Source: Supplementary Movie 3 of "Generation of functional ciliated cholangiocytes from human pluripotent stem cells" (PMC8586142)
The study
The authors differentiate human stem cells into cholangiocytes as a flat layer, break the layer into clumps and culture these in liquid, where they form hollow, ball-like cysts. They then test how the cells respond to hormones, drugs and fluid flow.

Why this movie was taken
It belongs to a set of tests of cyst function. The cysts come from the unmodified human embryonic stem cell line H9 and sit in buffered salt solution in a well of a 384-well plate at 37 °C. Secretin, a hormone that acts on bile duct cells, is added (100 µM in the methods); whether the first frame is just before or just after addition is not stated. Single panel, greyscale transmitted light, no fluorescent marker. 13 frames, about 15 min apart; the printed clock runs from 0 to about 3 h. Scale bar 200 µm.

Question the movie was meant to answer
How, if at all, do the cysts respond to secretin over time, and do they all behave alike?

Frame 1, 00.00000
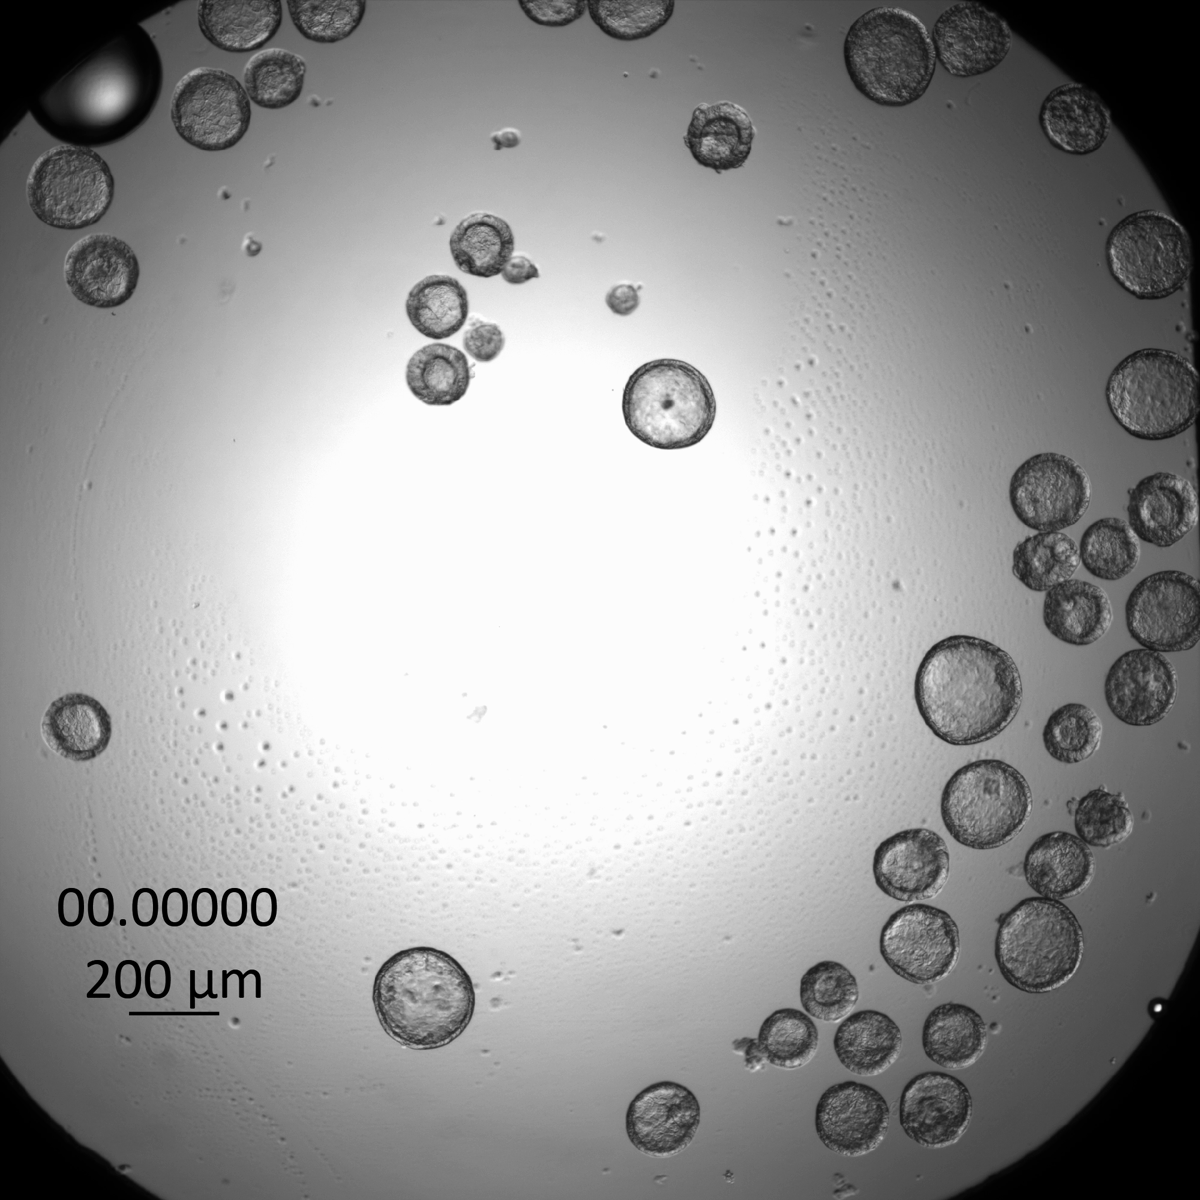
Each ball is a cyst of cholangiocytes, a closed epithelium around fluid with no duct to drain it. In bile ducts, secretin binds a basolateral receptor and raises cAMP. PKA then opens apical CFTR chloride channels, chloride/bicarbonate exchange through AE2 loads the lumen with bicarbonate (PMC8303798), and water follows, partly through aquaporins. If these cysts are polarised with the apical side inward, which transmitted light cannot show, added secretin reaches the receptor side directly and secreted fluid is trapped. Secretion should then enlarge the lumen and stretch the wall, so cyst size becomes a readout of net fluid transport.

The population starts out uneven. Some cysts are already inflated, about 200 µm or more across, with a thin wall around a wide, clear lumen. Others, nearer 140 µm, have a thick wall around a small cavity, as in the upper and lower members of the cluster of three in the close-up; the middle member is the same size but already has a wider cavity. A few small or ragged bodies show no clear lumen and may be poorly formed or damaged. These differences probably reflect starting clump size, earlier fluid accumulation or loss, and epithelial integrity. The dark speck in one large cyst could be shed cell material.

One frame cannot reveal secretion, and secretin may already be present, so this is a reference point rather than a certain unstimulated baseline. Thick-walled cysts may have more wall to thin as they expand.

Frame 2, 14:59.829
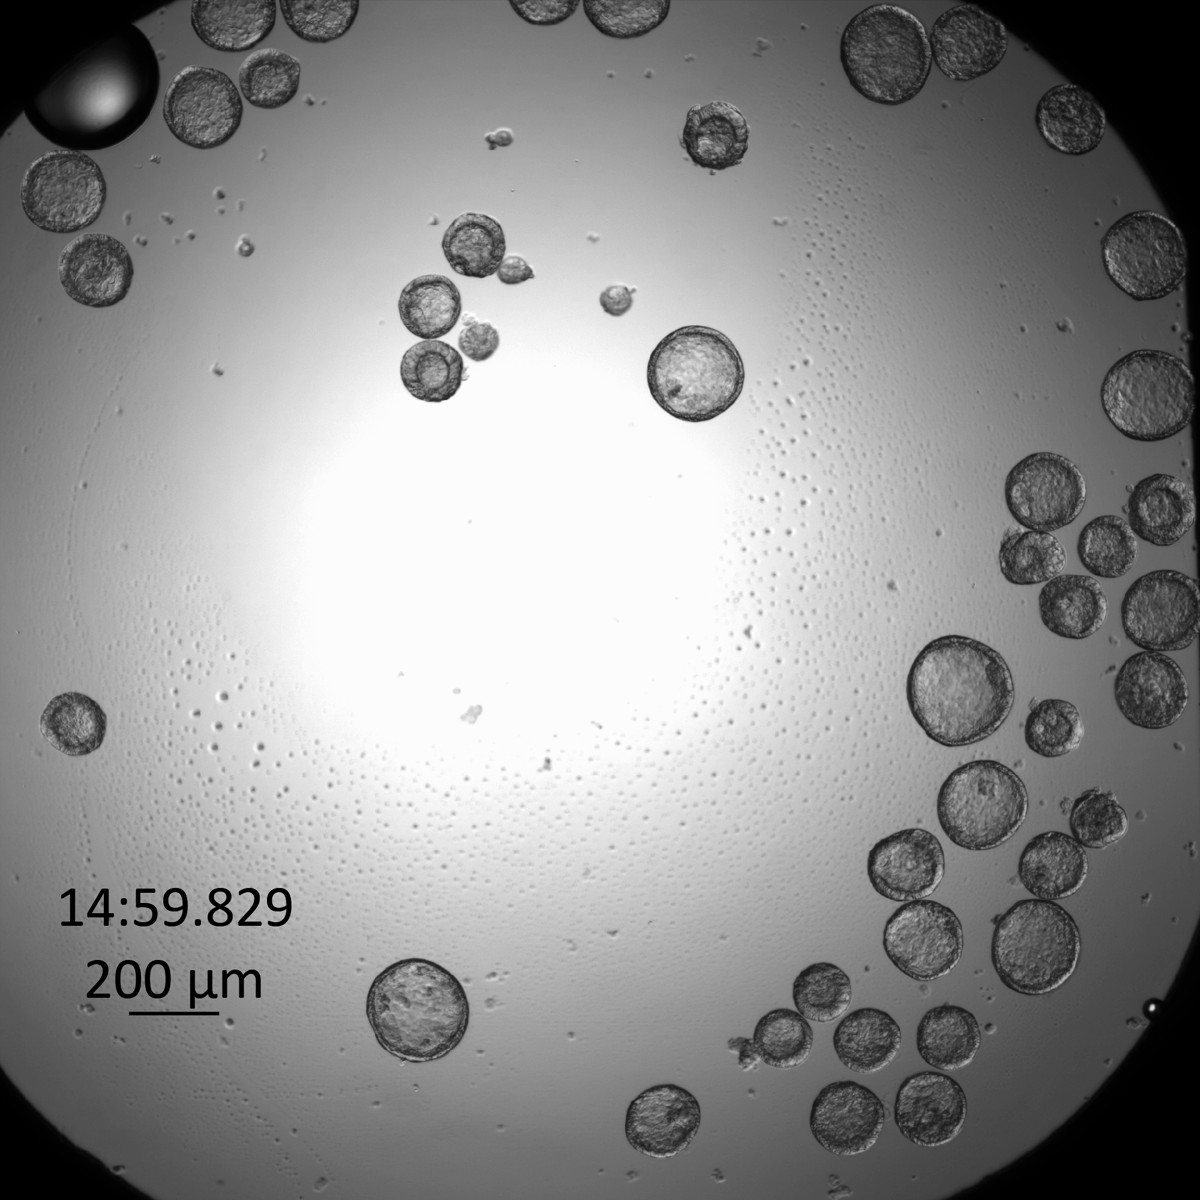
Fifteen minutes in, net fluid entry is still too small to enlarge the population clearly. Most cysts keep their diameter to within a few percent, and in the cluster of three the upper and lower members still have thick walls and small cavities. The large cyst carrying the dark speck is the best candidate for early swelling: it widens from about 205 to 213 µm, which for a sphere would be roughly a tenth more volume. It also travelled about 90 µm, so a change of tilt or focus could explain part of that.

This lag does not argue against secretin signalling. Receptor activation and cAMP production usually take minutes, but enough salt and water must then cross the epithelium to move the wall measurably.

The speck now lies off-centre. It may have drifted within the lumen, or ridden on the wall as the cyst rolled; these unattached cysts evidently move freely, so changes in apparent wall thickness need care.

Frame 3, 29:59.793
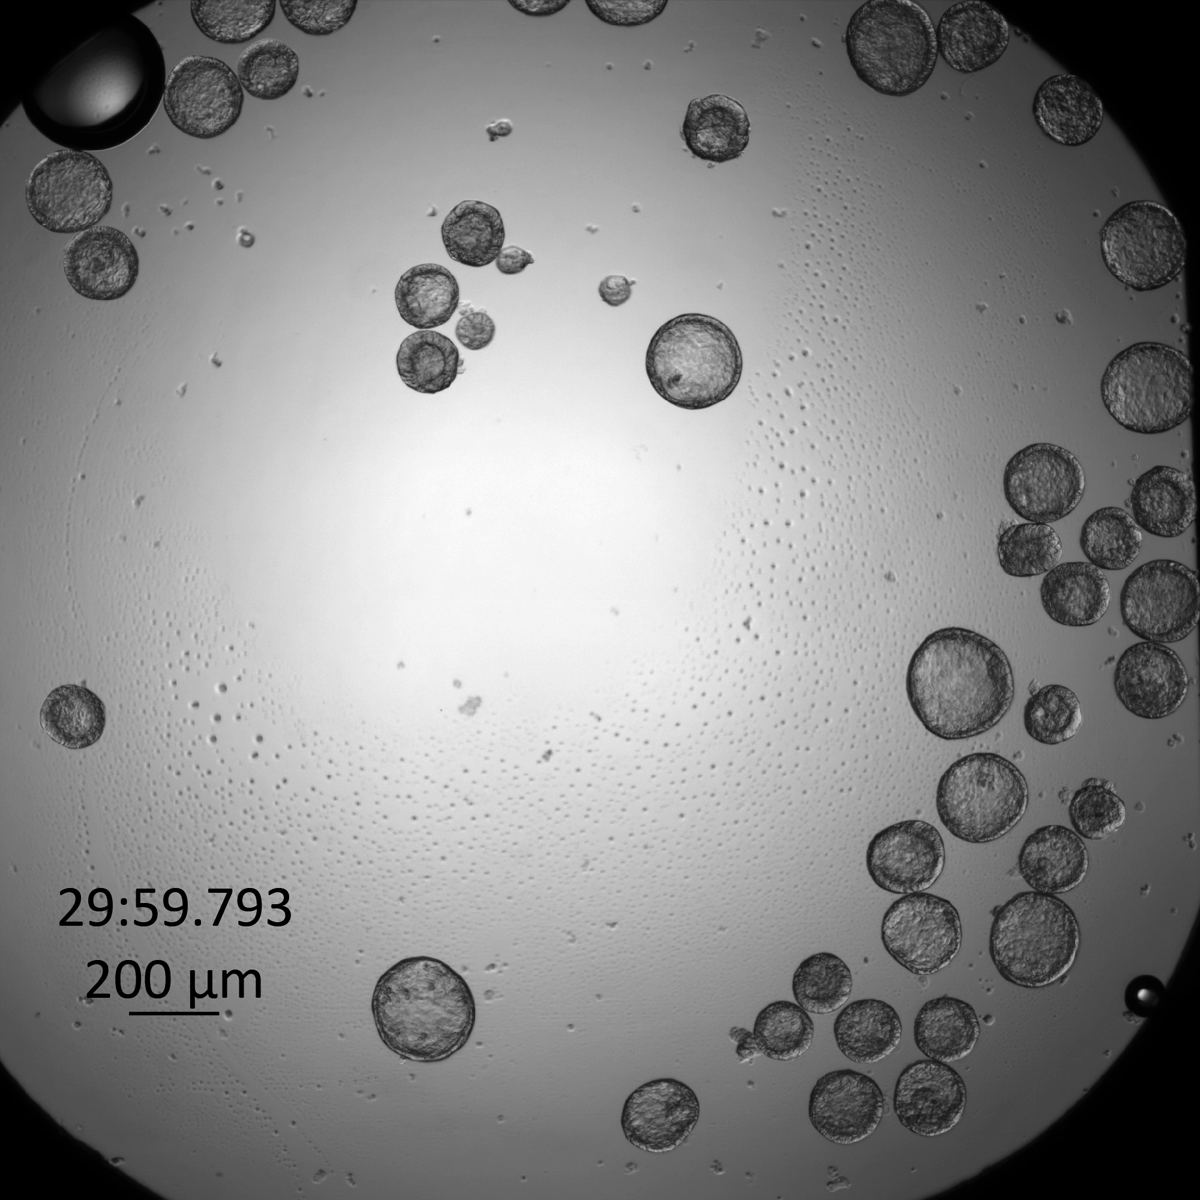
The cysts still show no clear population-wide swelling at 30 minutes, so any net secretion into their lumens remains too small to resolve. Most keep their diameter to within about 2 to 3%. The speck-bearing cyst stays near 213 µm, so its earlier widening has not continued, which weakens my suggestion that it was an early responder; a shift in tilt or focus now looks at least as likely. The large isolated cyst near the lower well edge may be slightly wider, but by only a few percent.

One thick-walled cyst in the cluster of three keeps its outer size while its cavity looks slightly wider. Fluid entry could begin that way, by flattening the wall before expanding the cyst, but the inner edge is also less sharp, so a change in focus could explain it.

Secretin may already be driving cAMP signalling and chloride channel opening, but these images cannot show that. Slow transport, fluid leak between cells or a weak response remain possible.

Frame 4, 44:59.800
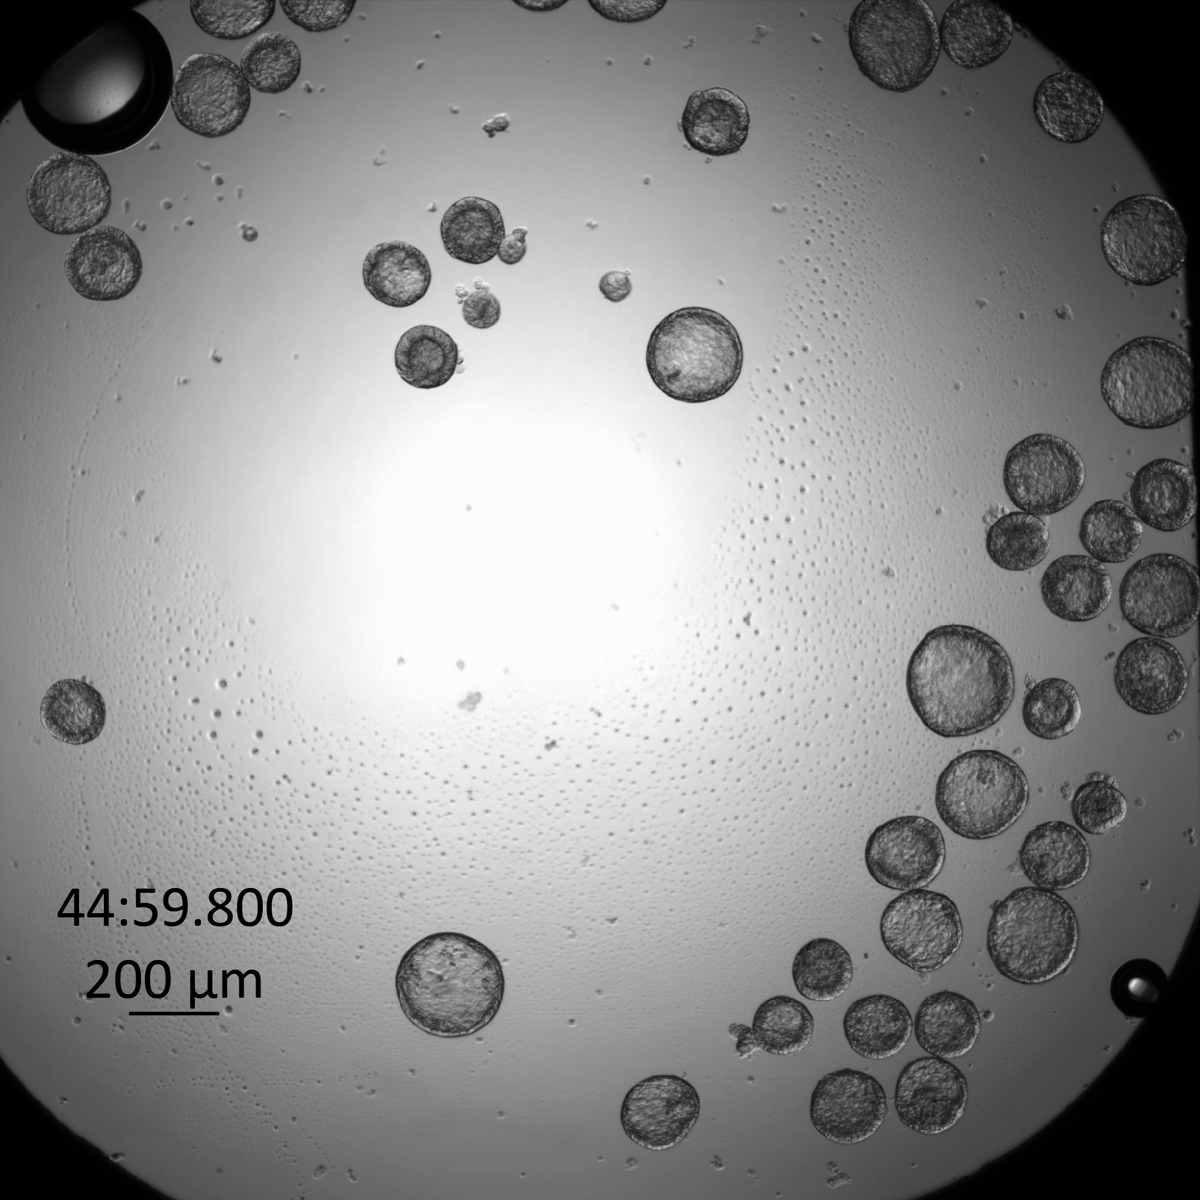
By 45 minutes most cysts have begun to take on fluid, slowly and by amounts that only the group makes convincing. About two thirds are now at least 1.5% wider than at the start and very few are narrower; the typical gain is about 3% in diameter, roughly a tenth in volume if spherical. Such a one-sided drift is hard to explain by rolling, which should make some outlines larger and others smaller, although a focus change could add to it. Salt and water entry spread across many cysts, rather than a few early responders, is the better reading.

The middle cyst of the cluster of three has moved away from its lower neighbour and is about 149 µm across, from 139 µm at the start, with its cavity still wide. The lower neighbour has gained only a micrometre or two and keeps its thick wall and small cavity. Two adjacent cysts under the same hormone thus appear to differ, perhaps in receptor or CFTR level, polarity or junction tightness.

The large isolated cyst near the lower well edge drifts about 80 µm and gains about 3% in this interval. The speck-bearing cyst stays near 215 µm, further weakening its early-swelling reading. Secretin signalling itself remains unseen.

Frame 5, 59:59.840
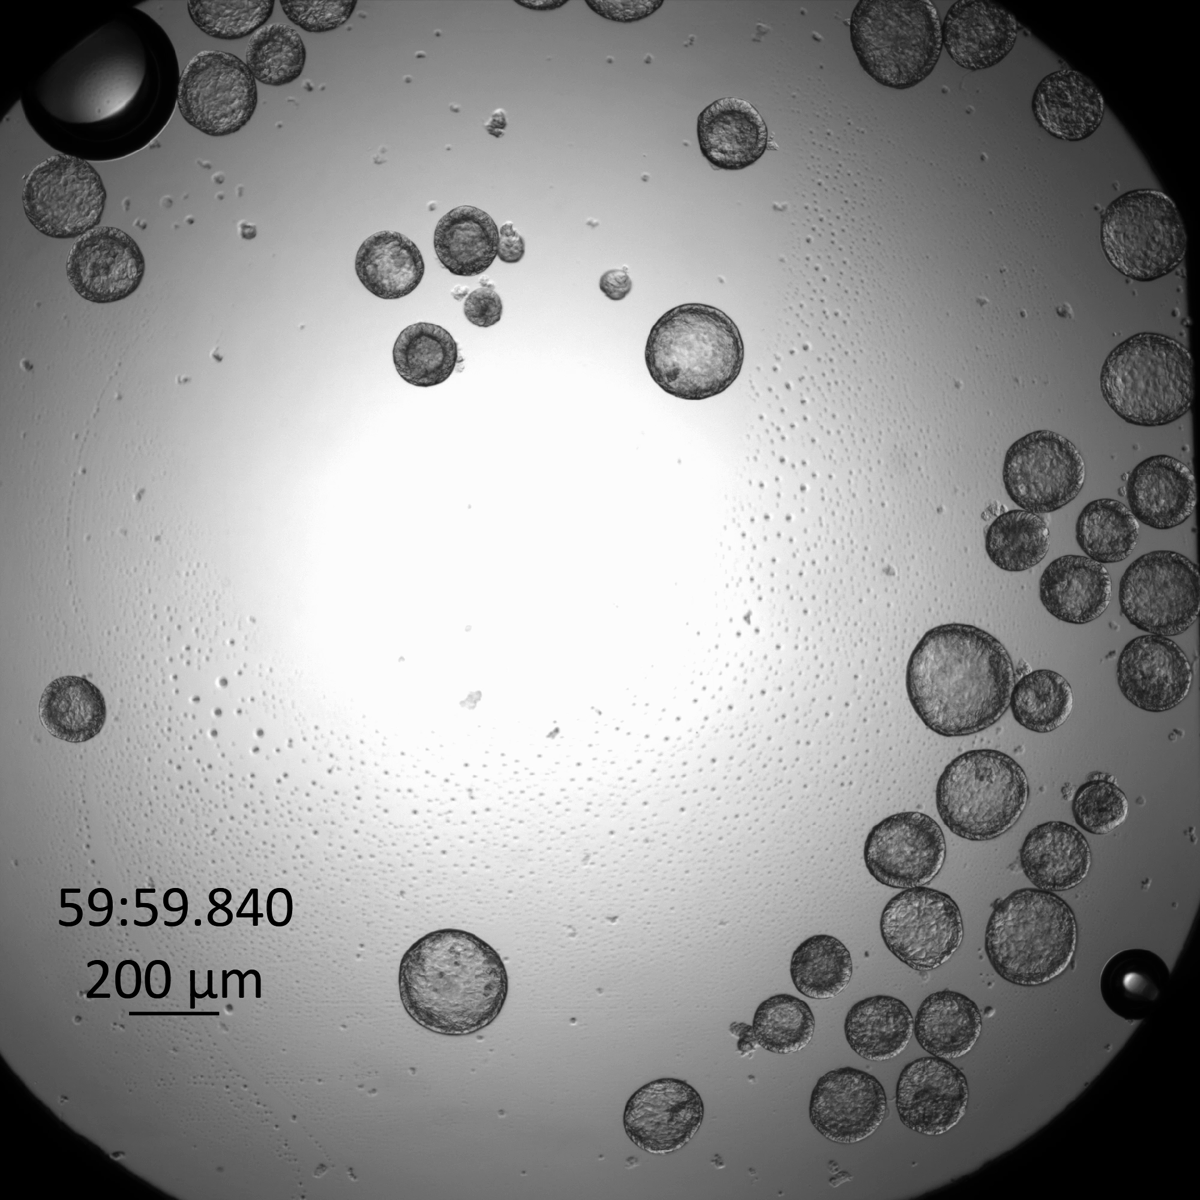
At one hour nearly all cysts are taking on fluid, slowly. Most are now wider than at the start, typically by 3 to 4% in diameter or about a tenth in volume, and in the last interval many more widen than narrow. In the cluster of three, the upper member widens from about 148 to 152 µm and the thick-walled lower one from about 142 to 145 µm, while the middle one, ahead of them earlier, adds almost nothing. The thick-walled cyst near the top of the well also looks a few percent larger, and the fold in its wall has smoothed out, as expected if filling stretches the epithelium; it has shifted position, so rolling could contribute.

Large, thin-walled cysts gain less in percentage terms: the speck-bearing one measures about 218 µm and the isolated lower one about 242 µm. In micrometres since the start, however, thick- and thin-walled cysts have gained about equally, near 6 µm. That is what similar secretion per area of wall would give, because a given flux moves the wall by the same distance whatever the cyst size. Unequal percentages so far therefore need not mean unequal secretin responses.

The brighter well centre reflects changed illumination, which also alters wall contrast.

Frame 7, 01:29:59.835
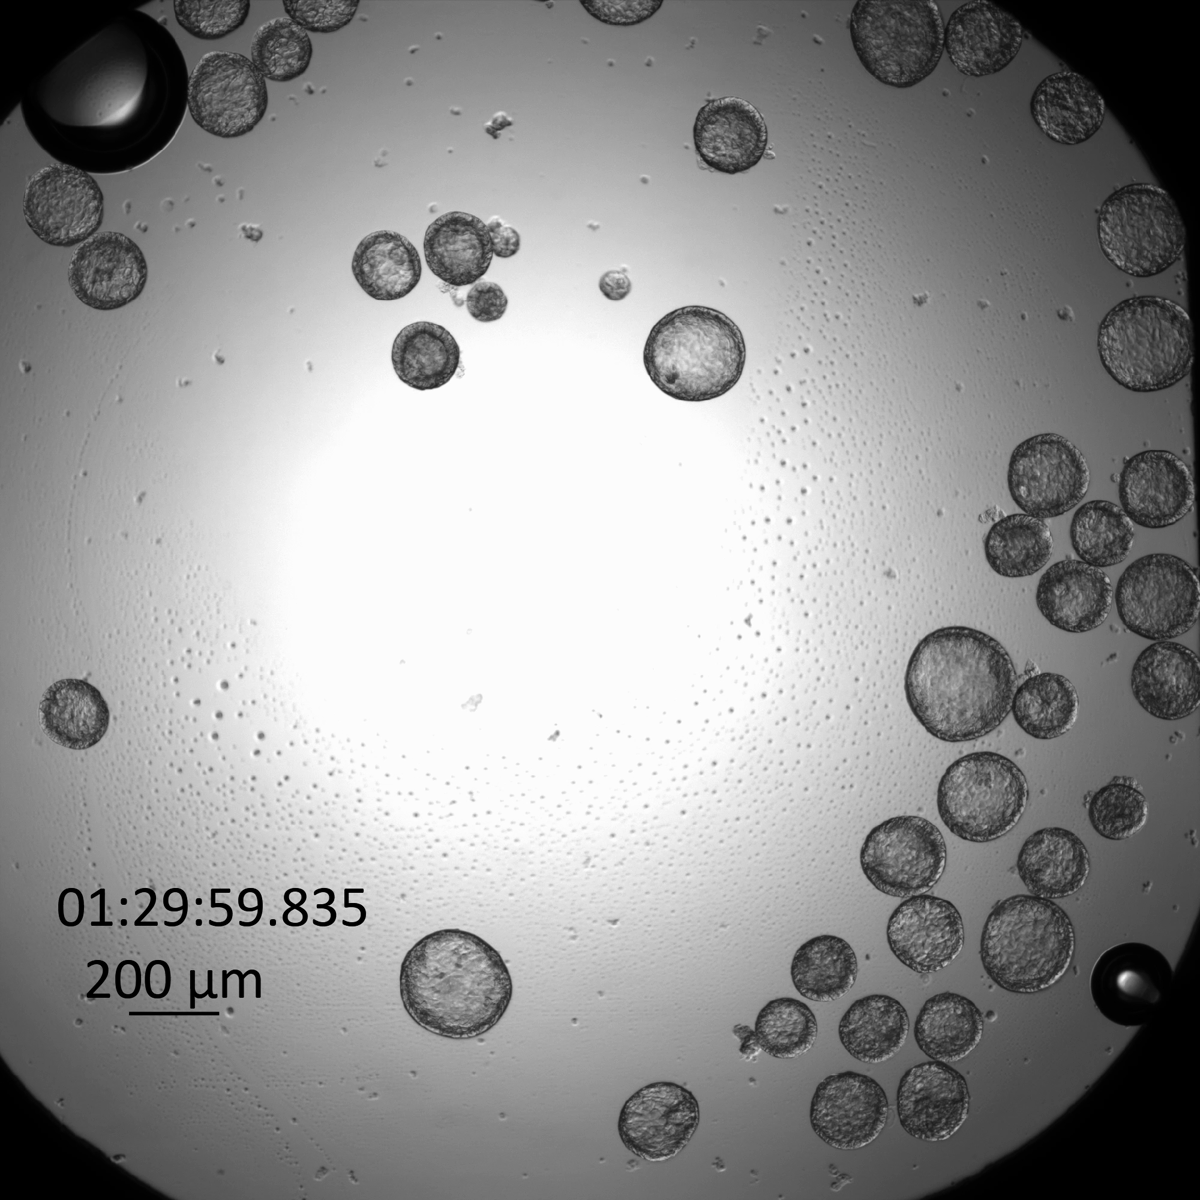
The cysts now show a clearer sign of net fluid entry, with the thick-walled ones beginning to pull ahead. In the cluster of three, the lower cyst widens steadily from about 145 to 152 µm, roughly 15% more volume if spherical, and its cavity broadens as well. That suggests luminal filling rather than just rolling. The upper member, the thick-walled cyst near the top of the well and the isolated one by the left edge gain similarly, while fixed debris keeps its spacing. My earlier contrast between the middle and lower cysts therefore looks like a difference in timing: the middle one has nearly stalled.

The large isolated cyst gains about 2% in diameter, the speck-bearing one 1 to 2%. Equal flux per wall area would add similar micrometres to each, so these epithelia probably secrete less, leak more or resist stretch.

One lower-right cyst gives the first sign of abrupt loss. It narrows from about 180 to 168 µm, nearly a fifth of its volume, within the last 15 minutes, while its immediate neighbours keep filling. Local leakage through its wall is a likely cause, though reorientation could contribute. Slow secretin-driven secretion fits the gains, but without an untreated control spontaneous filling remains possible.

